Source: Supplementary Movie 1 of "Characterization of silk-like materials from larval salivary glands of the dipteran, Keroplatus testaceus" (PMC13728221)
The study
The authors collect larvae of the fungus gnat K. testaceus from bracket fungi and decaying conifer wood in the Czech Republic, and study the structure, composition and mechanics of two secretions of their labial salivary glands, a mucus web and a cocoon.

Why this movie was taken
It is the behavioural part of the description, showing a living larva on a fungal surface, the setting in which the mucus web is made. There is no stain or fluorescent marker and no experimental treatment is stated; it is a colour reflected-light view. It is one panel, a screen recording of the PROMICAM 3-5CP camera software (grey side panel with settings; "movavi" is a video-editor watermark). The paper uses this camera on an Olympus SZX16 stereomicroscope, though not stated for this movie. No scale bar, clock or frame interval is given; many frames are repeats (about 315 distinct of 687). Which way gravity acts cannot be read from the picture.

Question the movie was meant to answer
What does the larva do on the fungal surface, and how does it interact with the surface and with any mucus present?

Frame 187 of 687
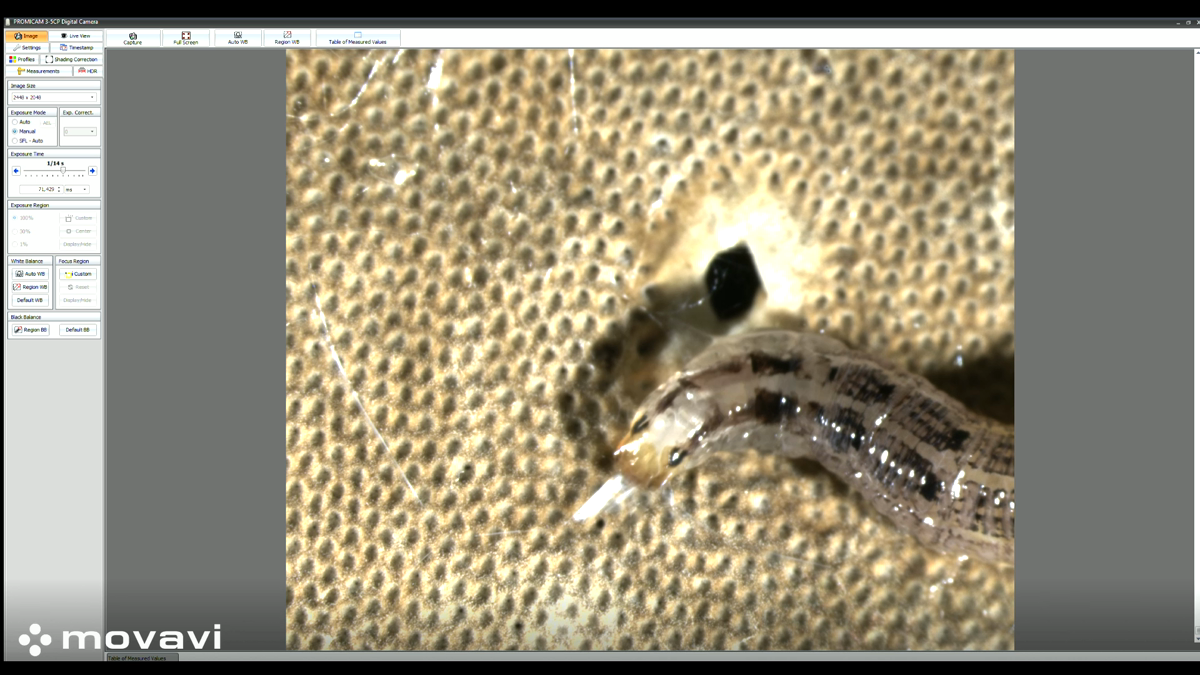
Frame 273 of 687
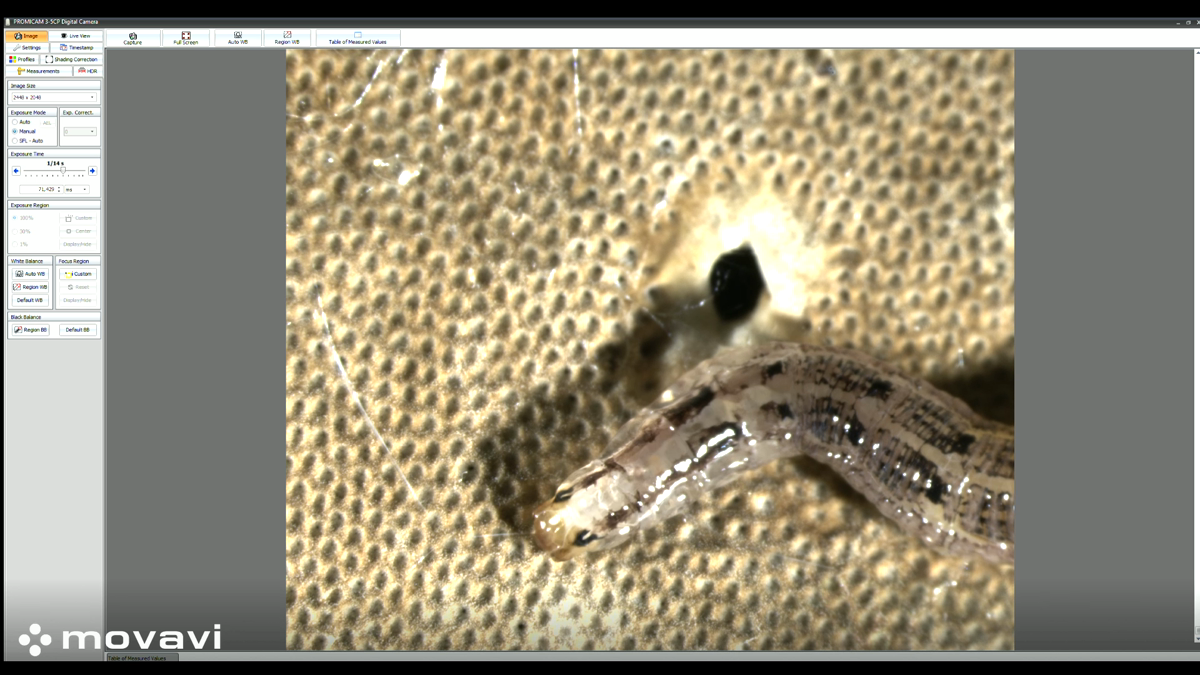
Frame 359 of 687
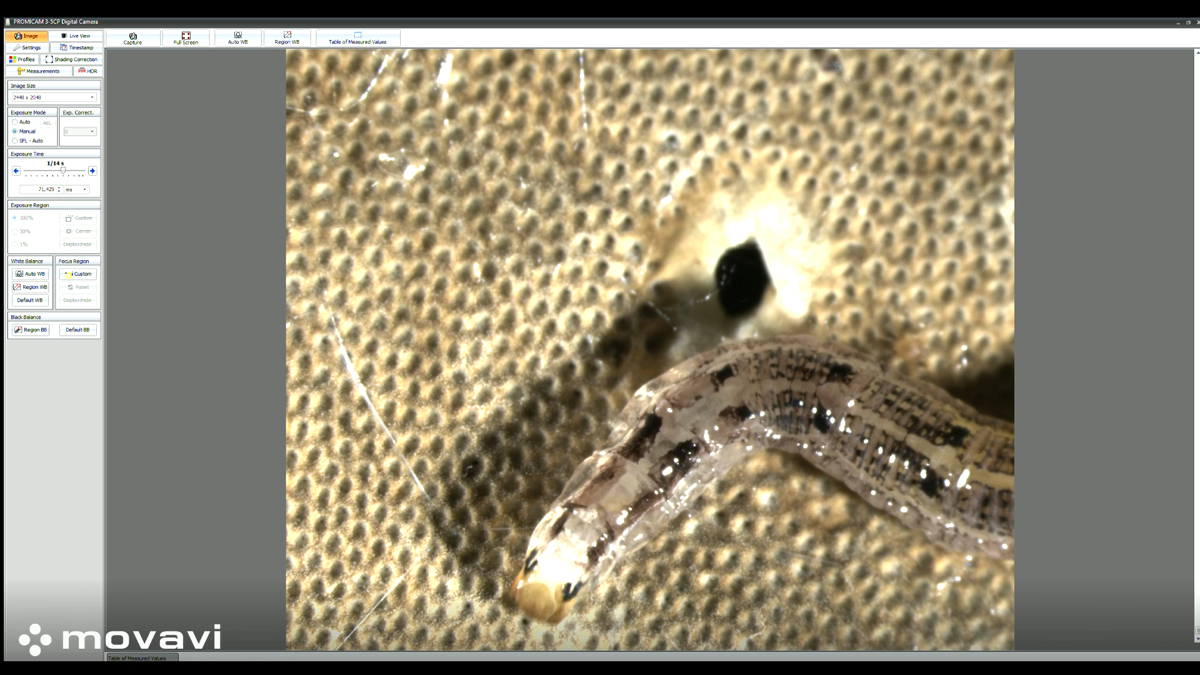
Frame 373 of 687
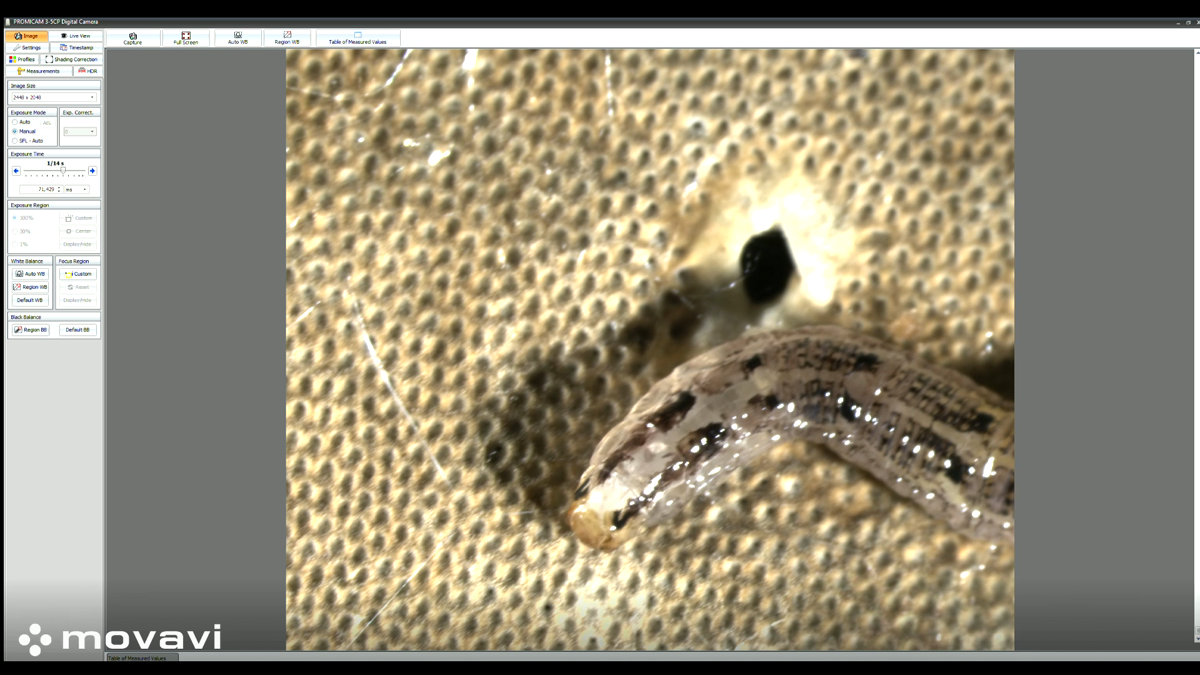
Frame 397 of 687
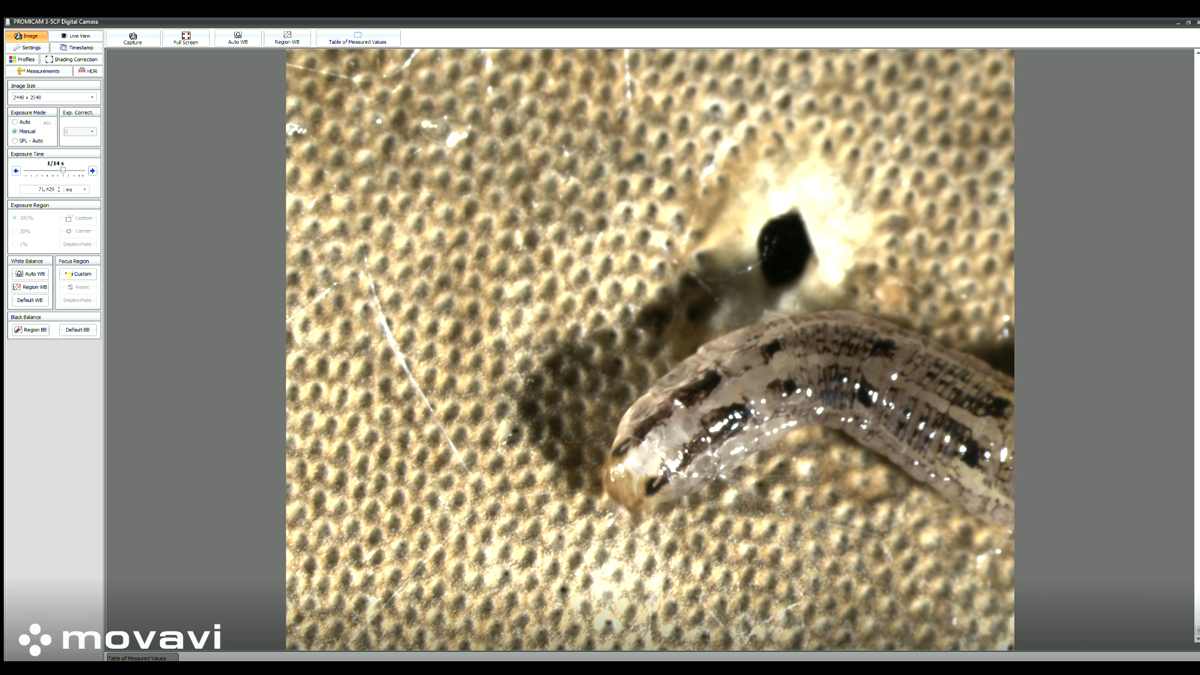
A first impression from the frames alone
The larva returns to one mucus anchorage and handles what looks like older web again. Seen: a broad band fixed to the pores at 133-205 already ran to pores the head had not visited. After long reaches elsewhere, a bridge and then a cord at 521-687 end within about one pore of that anchor. Known: labial gland secretion leaves at the mouthparts, and the authors say the larva eats its mucus with spores. Inference: the larva repeatedly uses a lasting anchorage, which could save secretion or concentrate trapped spores. Fresh mucus may also have been added. Changing glare could hide the web between visits.

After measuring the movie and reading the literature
Gnat larva works over a site already holding mucus
In one movie of one fungus-gnat larva, a mucus sheet was already fixed to the fungus before the head came near; the larva then kept its head or body over that spot for about 280 frames and backed off leaving strands fixed one to two pores from the same place, but whether these are old mucus, fresh mucus or both cannot be told.

What would prove reuse could not be done: old and new mucus look alike, the mouthparts are hidden, and there is one larva in one movie. What can be tested is where the mucus ends, whether it predates the head's visit, and whether the larva left and came back.

The place is real but looser than claimed. On the pore map (rms 0.5-1.2 px; spacing about 21-25 px) the first band's lit end stays within 15.4 px of its median in 22 of 22 sampled frames. Later strands end within one pore of it in only 4 of 24 frames, and within two pores in 24 of 24. A dark landmark pore argues against a registration slip. 'Different sites' is not supported; 'the same glue point' is not shown.

The first band did not need a filmed visit. It flares at 131-133 with the head about six pores away. I see a faint sheet by eye at 125-129, but brightness along its axis does not detect it before 133. When it was made is unknown, because the site is off-screen before about frame 31.

The 'long reaches elsewhere' are misdescribed. The bare-pore pattern at the anchor is lost in 71 of 71 sampled frames from 233 to 513, against 0 of 17 before the band, and is partly restored in 43 of 43 from 517. Images show head or neck lying over the site while the head swings beyond it. This is one long contact followed by withdrawal, not two visits.

What happens to the mucus is uncertain. The head advances along the band at 187-217, then recoils. At 601-617 a cord lengthens from the retreating head, as fresh or stretched mucus would. Afterwards the cord lies still, moving 5 px or less at three positions over 609-685, with the head clear from about 631. It runs about 26-28 px below the band axis, which counts against a simple carry-over of the same span. An old/new mix is my best guess (0.65); saving secretion or concentrating spores is untested.

The paper already states that fibres form stable anchoring points, membranes serve as tracks and mucus is eaten with spores. Glowworms of the same family re-ingest mucus from old lines. What is left is a corrected time course for one larva at one site: modest, and of a known kind. Particle-labelled mucus filmed under fixed multi-angle light would settle it.

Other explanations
(1) Fresh mucus laid during the 233-513 contact and drawn out on withdrawal. For: mouth region over the site; the cord grows as the head backs off at 601-617; ends and line are displaced about one pore from the band. Against: a sheet already ended near this site. About 0.3 as the sole source of the late strands; about 0.6 as a contribution. (2) One web always present, with glare and the body hiding it. For: the band goes from undetected to +79 within 4 frames (129-133) with the head far away, and broad glare vanishes at 223-225. Against as a full account: a broad sheet became two strands and then a cord. Compatible with the main account; it weakens 'return'. (3) Passive adhesion: a slimy body sticks and peels wherever it rests, with no use of an anchorage. For: the anchor lies under the pivoting body throughout. Against: the head runs along the band at 187-217. About 0.35; overlaps with the others. (4) A one-pore registration slip. Against: dark landmark pore and hundreds of inlier patches. Under 0.03. (5) Eating the band at 187-217. Possible, but the head occludes it and mouthparts are not visible. Rivals are not mutually exclusive, so the figures do not sum to one.

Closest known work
Nearest overall: PMC13728221 (source, opened): same species and movie; stable anchoring fibres, membrane tracks and mucus eaten with spores are stated. What is left as new: the pore-registered timing, i.e. one attachment region in use before, and exposed after, a long contact. Nearest independent: PMC5156358 (opened): Arachnocampa, same family, hauls lines with the mouthparts, and larvae 're-ingest the mucus when removing old or tangled lines'; same handling of older secretion, but a predator with hanging lines and no anchor tracked. PMC6683459 (opened): Neoceroplatus larvae live and move under their own mucus; eating not observed. PMC3843719 (opened): orb-weaving spiders eat and recycle webs with trapped pollen and spores; distant analogue. PMC12779207 (opened): silk webs in Keroplatinae, no such behaviour. Older Keroplatus behaviour papers cited by the source were not read.

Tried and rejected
SIFT and OpenCV were unavailable. The affine fit failed for frame 1 and was replaced by translation only, which is off by up to a few tens of pixels in early frames and is used only to say the head was far from the site. A brightness test for the sheet before frame 131 was negative. Brightness as a sign of old or new mucus was rejected because saturation follows glare. Band shortening as ingestion was rejected because the head occludes it. My first draft said the cord lay roughly along the band; a check puts it about one pore off, so that was withdrawn. Searches gave no paper on repeat anchor use in Keroplatus.

